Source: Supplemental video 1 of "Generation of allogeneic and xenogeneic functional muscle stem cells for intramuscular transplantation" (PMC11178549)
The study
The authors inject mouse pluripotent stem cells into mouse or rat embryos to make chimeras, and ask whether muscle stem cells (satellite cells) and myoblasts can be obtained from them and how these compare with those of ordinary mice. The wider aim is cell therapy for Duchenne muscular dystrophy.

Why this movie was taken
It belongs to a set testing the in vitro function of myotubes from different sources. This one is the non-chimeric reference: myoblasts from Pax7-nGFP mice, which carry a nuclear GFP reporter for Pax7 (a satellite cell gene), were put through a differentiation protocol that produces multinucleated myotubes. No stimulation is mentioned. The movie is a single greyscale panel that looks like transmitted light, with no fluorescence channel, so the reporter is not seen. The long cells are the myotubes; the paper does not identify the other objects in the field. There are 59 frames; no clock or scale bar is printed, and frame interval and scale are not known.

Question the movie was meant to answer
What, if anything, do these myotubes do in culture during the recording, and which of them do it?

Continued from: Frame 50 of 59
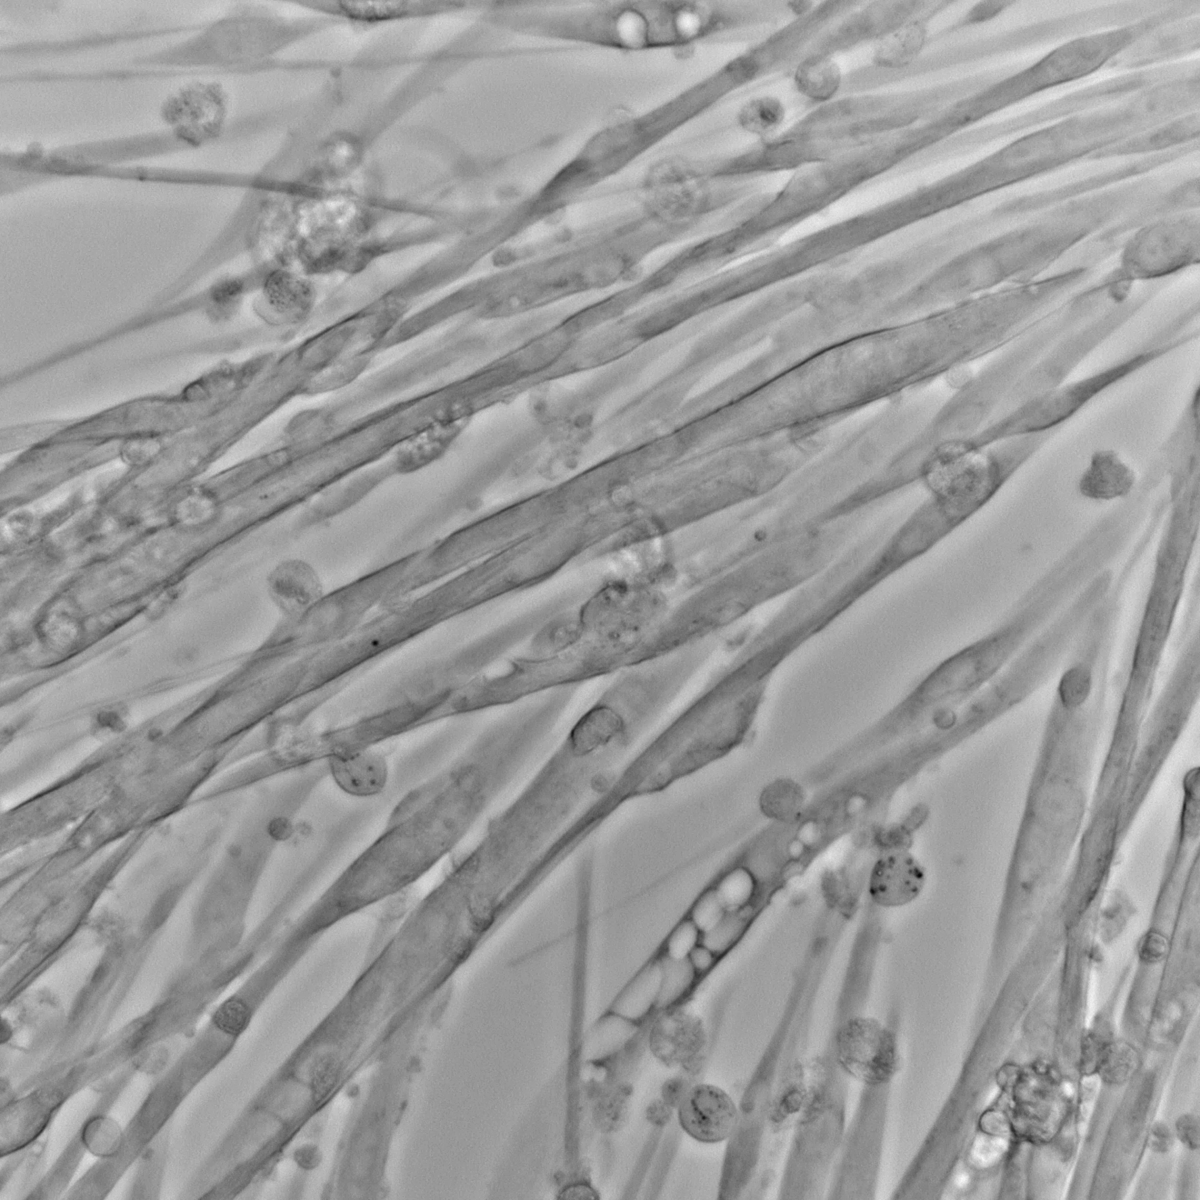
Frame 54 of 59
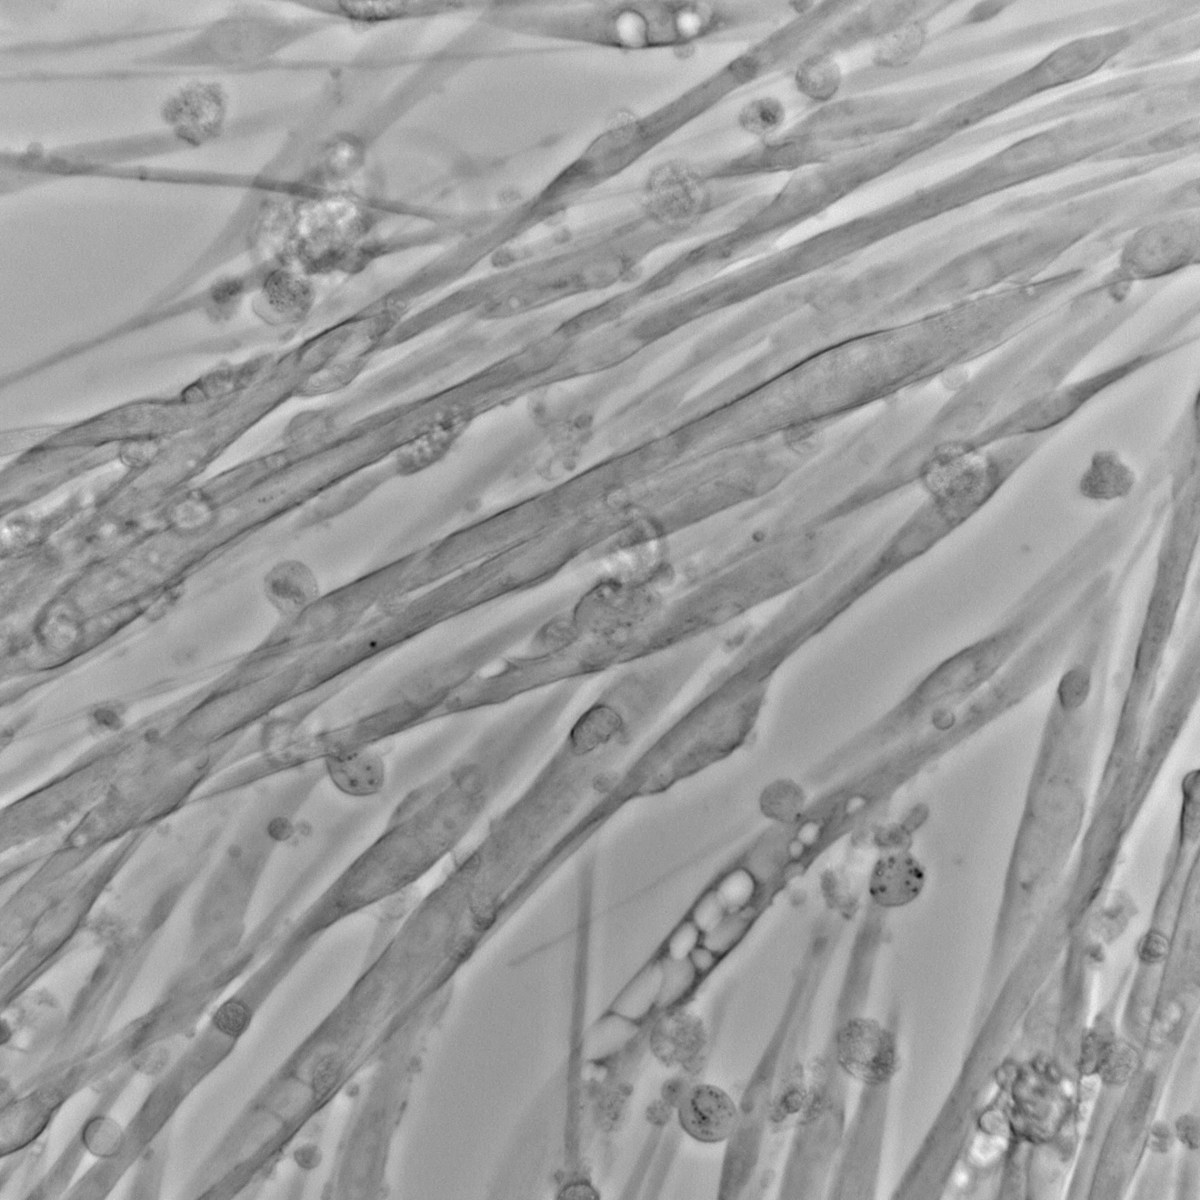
The central and steep myotubes twitch twice, at frames 52 and 54, with rest at 51 and 53. At frame 52 the central speck, the rounded body at the edge and the lobed body below slide toward their left-hand ends, the steep crossing beyond the vacuolated cell bends away from the round-capped myotube, and the granular cluster rises about an eighth of a myotube width. By frame 53 all have returned, with only the cluster slightly behind.

At frame 54 the central strands are pulled even farther, but the steep crossing has moved less than half as far as at frame 52 and the cluster has hardly moved. The frame seems to catch a twitch early, when the central strands have shortened and the steep strands are just starting, the same order as at frame 32. Actomyosin shortening that begins or develops sooner in the central strands would explain this; separate firing with a variable delay would be less consistent from twitch to twitch.

The upper-left strand stays near rest, with only a slight leftward offset at frame 52, so it is not part of these two twitches. The vacuolated cell shifts very slightly at frame 52 and returns.

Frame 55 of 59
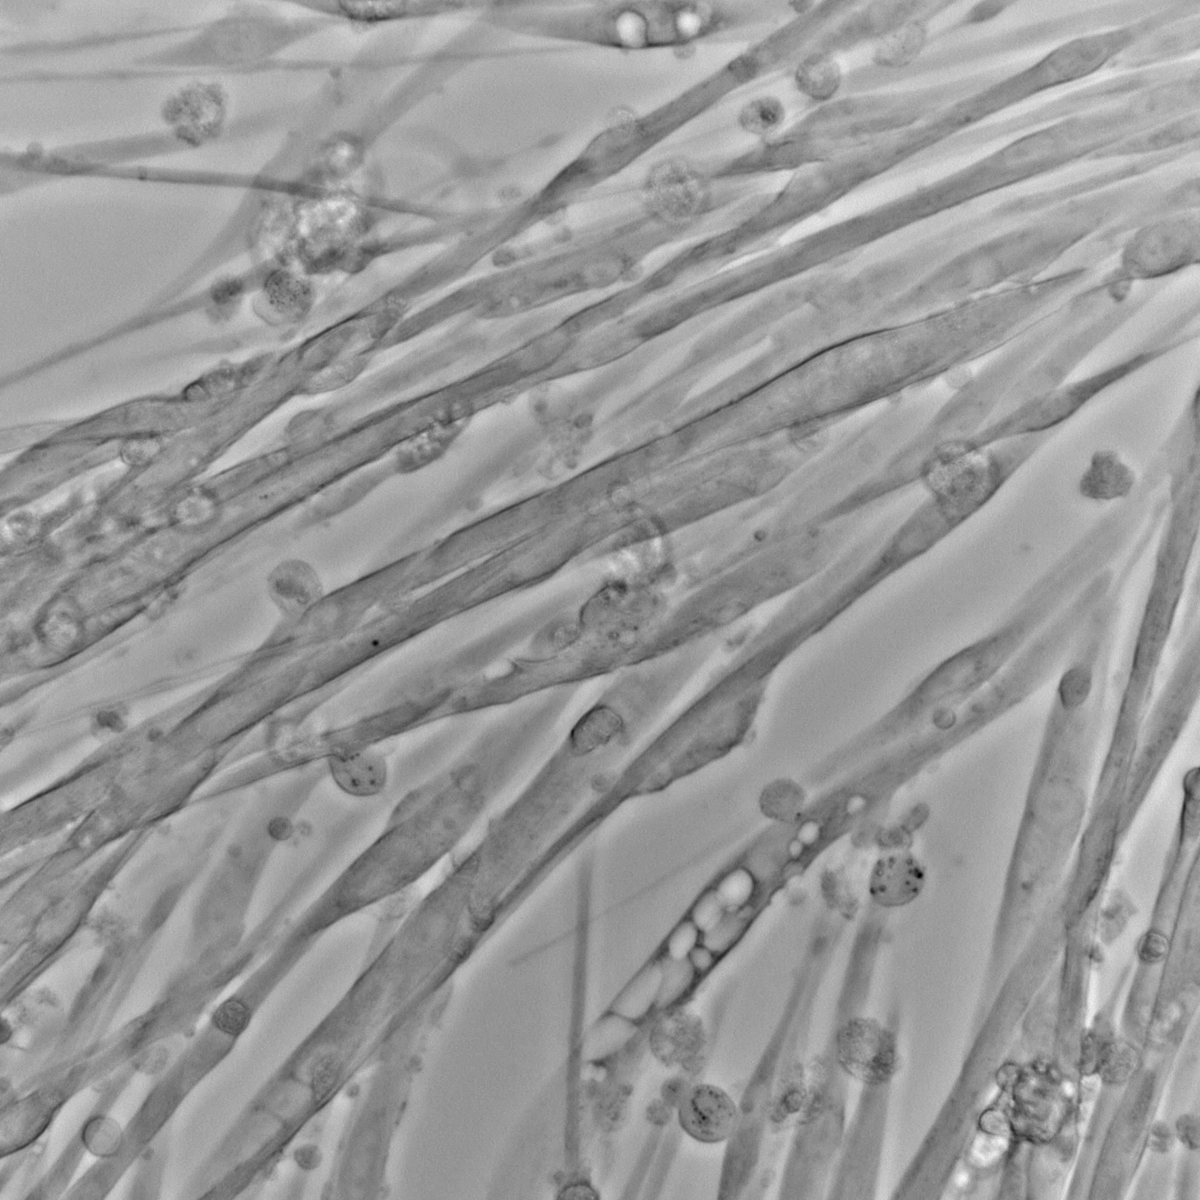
The central and steep myotubes relax together from the pull of frame 54. The central speck, the rounded body at that myotube's edge and the lobed body on the strand below all slide back toward their right-hand ends, by up to about a fifteenth of a myotube width, and come to rest where they lay before the twitch. The lobed body's outline and inner granules sharpen again, much as they did by frame 38, so the blur came from movement and not from damage.

Beyond the vacuolated cell, the crossing of the steep strands returns to its bent resting shape, with the slit below it reopening. The strand is straighter during a pull and more sharply bent at rest, so the sharper bend here marks recoil as actomyosin relaxes and is not another pull. The granular cluster lies at its resting place.

The granular cell on the upper bundle also gives back its sideways shift, so the recoil spreads over several parallel strands. The upper-left strand stays at rest. The central and steep groups thus share this release, as in earlier cycles, while the upper-left strand again keeps its own timing.

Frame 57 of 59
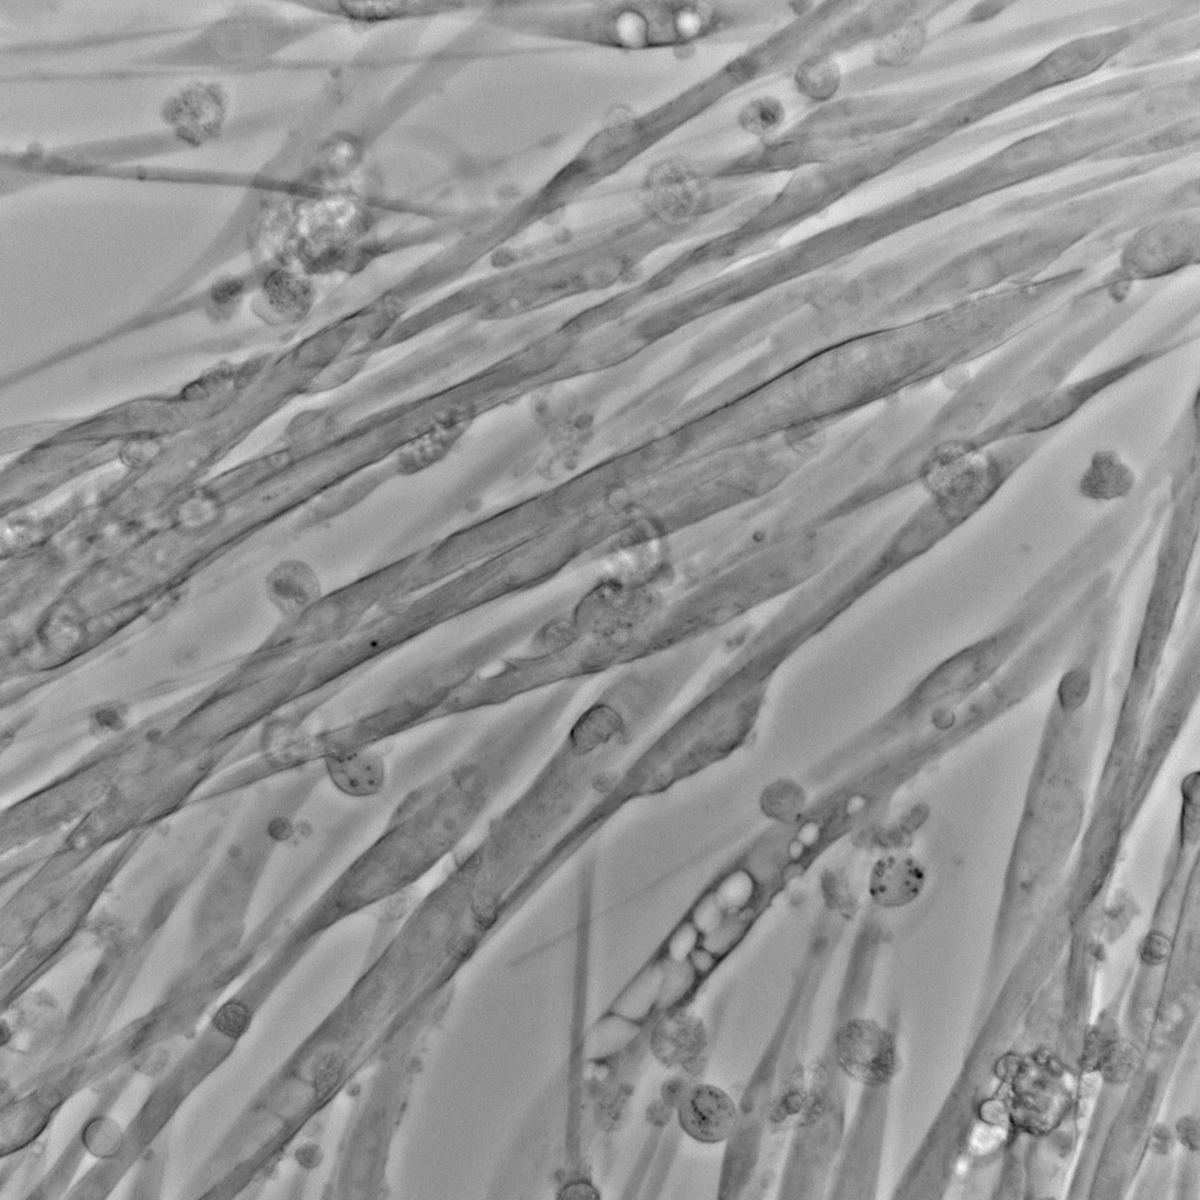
The steep myotubes beyond the vacuolated cell contract again at frame 57, after resting at frame 56. The crossing moves away from the round-capped myotube, and the strand through it straightens as it is drawn tight. The granular cluster rises about a seventh of a myotube width toward the crossing, while small bodies on the strand beyond move the opposite way. Approach from both sides is what local shortening of the strand by actomyosin would produce, and it repeats the pull seen at frames 13, 16 and 52.

The lobed body on the strand below the central myotubes slides toward its left-hand end in the same frame. The central speck and edge body move the same way by about a third as much, as at frames 20, 45 and 47. In each of those frames the cluster is near its highest, so the central myotubes have probably contracted first and are already relaxing.

The upper-left strand is only slightly offset. The lower part of the vacuolated cell and the tip of the round-capped myotube shift very slightly with the steep group; they are probably towed, since neither moves when that group rests.

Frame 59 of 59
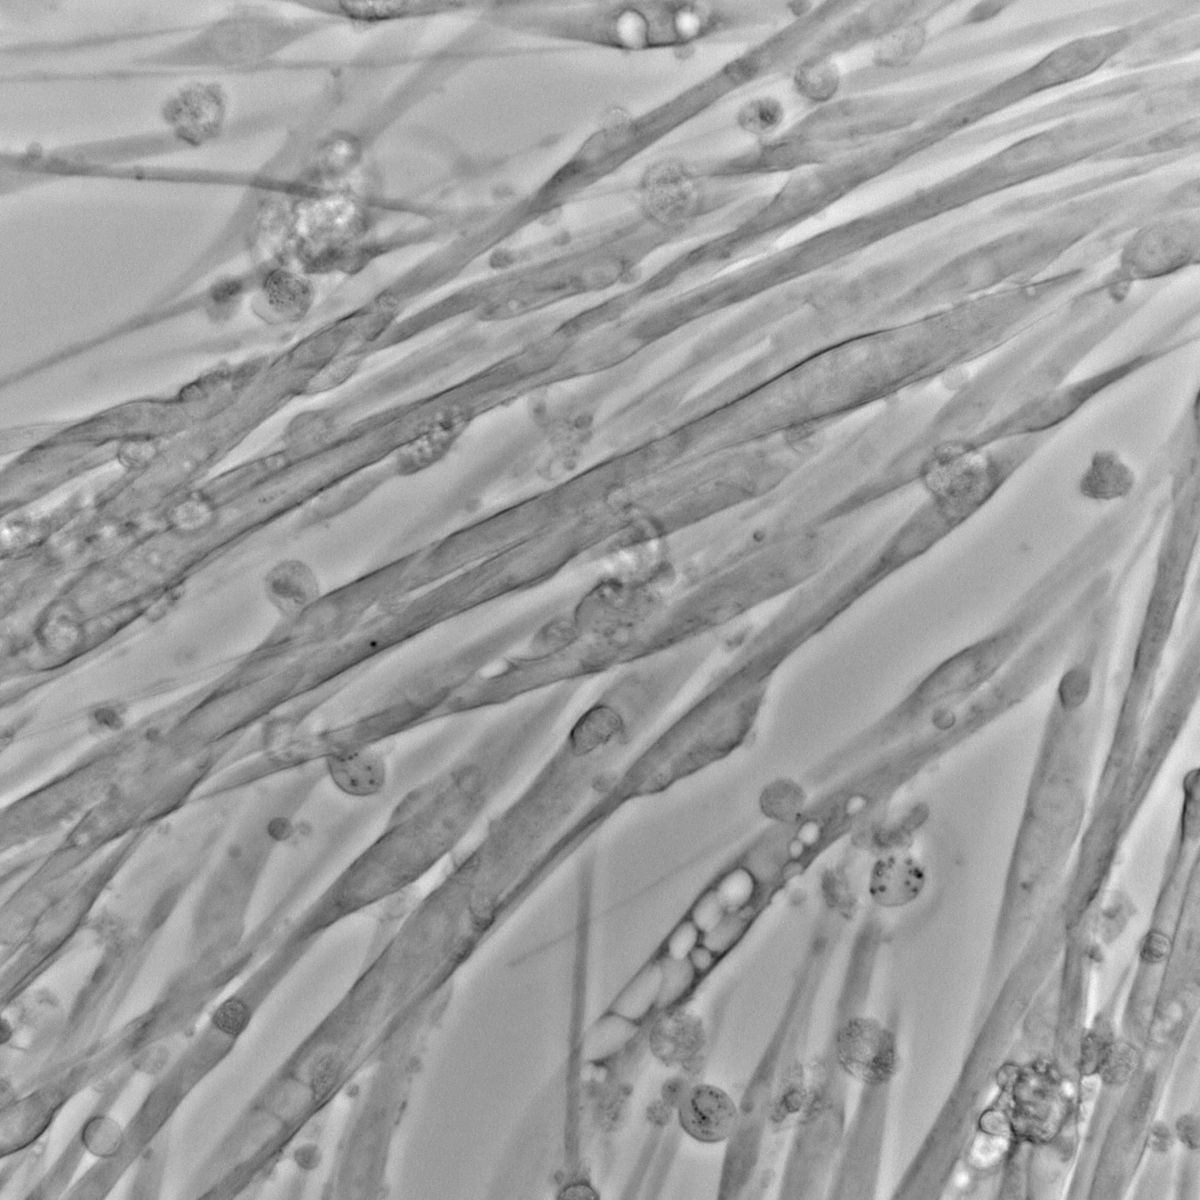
All groups rest at frame 58, and at frame 59 the upper-left strand and the central myotubes pull together as the recording ends. The upper-left strand draws toward its left-hand end by about a twelfth of a myotube width, as strongly as at any time. The central speck, the rounded body at the edge and the lobed body below slide the same way by about half as much, and the strand with the granular cell shifts toward them.

Beyond the vacuolated cell, the steep strands and the granular cluster remain at rest. As at frame 35, this looks like the start of a twitch in which the central strands shorten before the steep ones; the movie stops before a later pull could be seen.

Overall, most of these myotubes make brief, fully reversible twitches without stated stimulation, best explained as spontaneous actomyosin contraction. The central strands, the strand with the granular cell and the steep strands behave as one group with a repeated order, while the upper-left strand keeps a schedule of its own. The vacuolated and round-capped cells move only slightly with the steep group and are probably towed. Whether the group is joined electrically, mechanically or by continuous cytoplasm remains unresolved without calcium or voltage recording.

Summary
Pax7-lineage myoblasts have fused into long, largely parallel myotubes. In such syncytia, depolarisation normally releases calcium from the sarcoplasmic reticulum and lets actin and myosin shorten the cell; adhesions and elastic cytoskeleton then restore its length. Calcium, voltage and sarcomeres are not seen here, so that chain is inferred.

Most of the myotubes twitch throughout. Each movement is small, about a twentieth to a seventh of a myotube width, and usually reverses by the next frame. The upper-left strand pulls toward its left-hand end in about 18 of the 59 frames, sometimes alone (5, 7, 19, 46, 49) and sometimes with the others (10, 13, 22, 42). The central strands, the strand with the granular cell and the steep strands beyond the vacuolated cell form a second group. The central strands pull clearly in 13 frames and the steep strands in about 24, and both move in 11 of these. At frames 23–26 and 50–51 the culture is nearly quiet, as it is in many single frames between twitches. Isolated debris hardly moves and resting positions repeat, which fits contraction and recoil and not drift, migration, fusion or lasting contracture.

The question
These myotubes contract repeatedly without any stated stimulation. The upper-left strand, the central strands and the strand below them, the strand with the granular cell and the steep strands all take part. At the steep crossing, material on the two sides approaches during each pull, so local shortening is visible there and not just towing. The vacuolated cell and the tip of the round-capped myotube move very slightly with the steep group and are probably towed. The movie answers the question well for contraction and only partly for which single cells generate the force. Twitches come at least about once in every two to three frames in the steep group. That is close to the sampling limit, so some fall between frames, the true beat may be faster, and no rate per second can be given.

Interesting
First, the central and steep strands, on opposite sides of an open gap, seem to share one beat. Across all frames their positions follow a single loop: the central strands are displaced first, then the steep crossing, and the granular cluster last (frames 35, 59, 54, 10, 13, 20, 27 and 33 arranged by phase). I am confident of the shared loop and less so of its direction, which I infer from the slow tail that looks like relaxation. In neuron-free rat cultures myotubes often fire in shared bursts, attributed to electrical interconnection through unfinished fusion or to branching (PMC5095645). Fast calcium imaging with a gap-junction blocker, or dye injection, would test this here.

Second, the upper-left strand keeps its own schedule. It overlaps with the central pulls in 7 of their 13 frames, not clearly more than chance. A separate pacemaking syncytium is likely; voltage recording from both would settle it.

Third, the vacuolated myotube keeps its vacuoles and shows no pull of its own. It may be degenerating or lipid-laden. Its small movement with its neighbours is fairly certain, the cause of the vacuoles is not; lipid and viability dyes plus electrical stimulation would help.

